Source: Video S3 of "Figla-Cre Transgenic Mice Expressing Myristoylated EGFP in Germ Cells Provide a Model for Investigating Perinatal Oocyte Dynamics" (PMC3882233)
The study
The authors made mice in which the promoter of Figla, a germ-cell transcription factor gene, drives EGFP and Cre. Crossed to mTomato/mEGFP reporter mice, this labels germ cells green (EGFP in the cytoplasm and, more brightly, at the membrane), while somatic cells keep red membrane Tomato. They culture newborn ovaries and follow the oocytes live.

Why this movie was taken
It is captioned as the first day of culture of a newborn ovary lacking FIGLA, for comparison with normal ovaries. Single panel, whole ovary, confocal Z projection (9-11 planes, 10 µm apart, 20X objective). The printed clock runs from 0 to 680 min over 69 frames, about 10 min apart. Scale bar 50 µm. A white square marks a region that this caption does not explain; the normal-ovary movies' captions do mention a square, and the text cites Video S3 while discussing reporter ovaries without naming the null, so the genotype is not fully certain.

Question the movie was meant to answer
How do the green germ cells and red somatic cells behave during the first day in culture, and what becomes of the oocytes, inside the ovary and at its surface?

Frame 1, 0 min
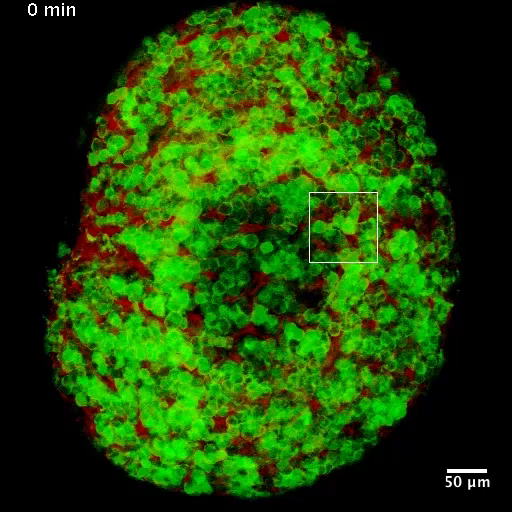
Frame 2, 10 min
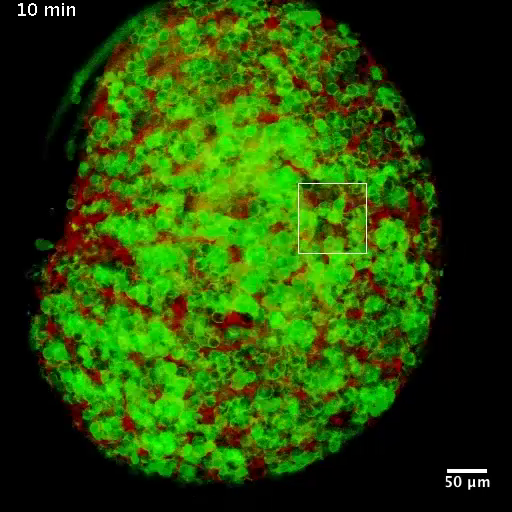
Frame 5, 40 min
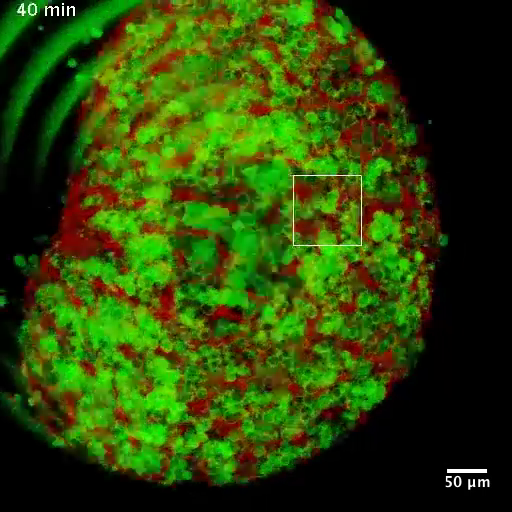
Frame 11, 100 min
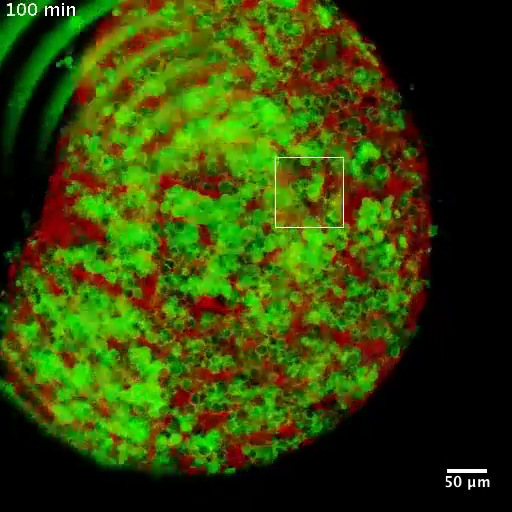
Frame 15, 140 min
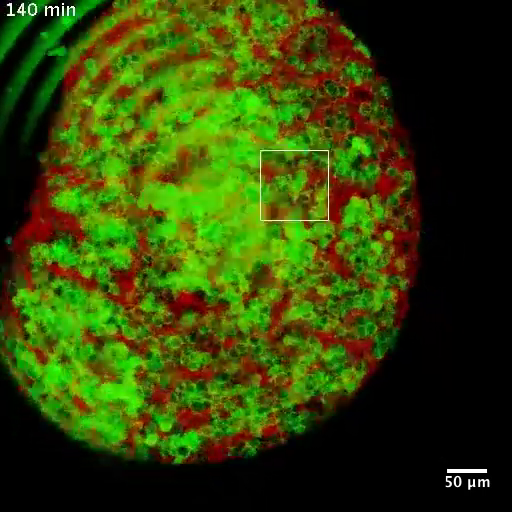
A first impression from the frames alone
Oocytes change from EGFP-filled to rim-only within hours. Seen: at 0-40 min many oocytes in the lower hilum-side lobe look solidly EGFP-filled. From about 270 min, and clearly by 420-680 min, many in the same tissue show bright rims around dim interiors while Tomato persists. Established: Figla-promoter EGFP is cytoplasmic, whereas membrane EGFP is permanent once Cre has acted, so a filled-to-rim change would expose a fall in promoter-driven EGFP. Inference: Figla promoter output or cytoplasmic retention may decline during early culture. EGFP is usually stable, so a fall over hours would need turnover, leakage, growth dilution or bleaching as well as lower transcription. Projection depth and better focus could mimic the change.

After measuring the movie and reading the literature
Hollowing egg cells probably an imaging effect
Part of a cultured newborn mouse ovary goes from solid green to hollow-looking egg cells, but most egg cells that could be followed did not lose green from their middle relative to their edge, so the movie does not show the Figla reporter switching off.

What cannot be tested comes first: without unprojected stacks, nothing here shows why oocytes look hollow. What can be tested is whether single oocytes lose green from the centre relative to the rim.

The look is real in the lower lobe. Ring-like cells rise from 29.6 to 55.6 per 10,000 px and bright area falls from 47% to 7%; elsewhere the first and last frames are alike (39.0, 37.6), with a dip between. Rings are common at time zero.

Following oocytes forward, as many fell as rose by more than 0.2 in centre/rim ratio: 34 and 34 in 475 tracks over three windows. In the lobe from 330 to 680 min, 1 of 25 fell and 2 rose. A fall in every cell by 20% would have been obvious. Against this, tracks started from late frames show more falls than rises, 66 against 28 of 505, and one set outside the lobe had a median fall of 0.040 (25 falls, 9 rises, of 108). Starting late favours clear rings, but a minority effect remains possible. Those cells are mostly not in the lobe, so they do not explain the look that was reported. Many cells could not be followed, none through the whole movie, and most projected cells do not resolve a rim, so slight or lost-cell changes are missed.

The imaging was not steady: the outline shrank about 40%, green fell while red more than doubled, and ring counts tracked sharpness (rho 0.97), which rings also raise. I infer that overlapping layers and blur gave way to fewer, sharper layers. Fig 2B panel 2 shows rim-dominant oocytes in an uncultured newborn section, so a hollow look needs no loss in culture. The paper has no cytosolic EGFP time course. The nearest later study opened, PMC12796176, used membrane GFP only.

A side result may be more useful. S4, captioned null, is the ovary in the S1 file (0.78-0.91 at three matched frames). This movie's last frame matches S2, captioned normal (red r=0.62; red 4 of 4 quadrants, green 3 of 4). The square that the S1 legend names is in 69 of 69 frames here and 0 of 164 there. S1 and S3 were very probably exchanged, although the clocks do not join. This is then the normal ovary, S2 continues it, and there is no independent replicate.

Raw stacks, measured at each oocyte's mid-plane, and an ovary imaged only at start and end would decide.

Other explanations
1. General fall in Figla-promoter EGFP in most oocytes: about 5%. For: lobe look, falling green/red. Against: in f20-69 sets at least 77% of tracked cells in each set did not fall by >0.2. A fall below about 5% in the ratio is not excluded.
2. True interior loss in a minority: about 12%. For: backward sets (25 falls v 9 rises of 108; <0.8 cells 7->20 of 108) and late dark centres in the montage. Against: forward sets are balanced (10 v 9 of 99; <0.8 cells 3->8 of 99); starting from late frames favours clear rings; it is not concentrated in the lobe (5 of 34), where the look changed most.
3. Bleaching or gain as main cause: about 5%. For: rim and centre dim together in f20-69. Against: red more than doubles as green falls, and equal dimming does not make a rim look.
4. Compression: about 3%; explains the reversible spike at f61 (sharpness 0.110, ring 44.4, then 38.8 at f65), not the slow trend.

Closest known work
Nearest: PMC3882233 (source, opened): same mice and movie; cytosolic plus brighter membrane EGFP at birth; no cytosolic EGFP against culture time.
PMC12796176 (opened, passages): 4D imaging of Oct4-CreERT2;mTmG ovaries for about a week; membrane GFP only, so it cannot show a filled-to-rim change; about oocyte fate and phagocytosis.
PMC1906760 (opened, passages): Figla transcripts from E13.5, persisting in the adult ovary; arrays to newborn, no reporter imaging.
PMC13226715 (found, not opened): live imaging of fetal ovaries.
Five searches found no report of this change. Left as new: no biological result; only the probable exchange of two movie files.

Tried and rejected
Unchecked tracking: tracks ended in dark gaps (<0.7 rose 7->27%) and one ratio was undefined; replaced by checks. S3 f69 v S2 f1 same-cell test: only 7 and 5 hollow cells, opposite directions. Ring count alone: follows sharpness. My first report's stress on a lobe-only effect was narrowed: the minority tail in a check is not in the lobe. Untested: raw stacks, endpoint-only imaging, Figla transcript staining.

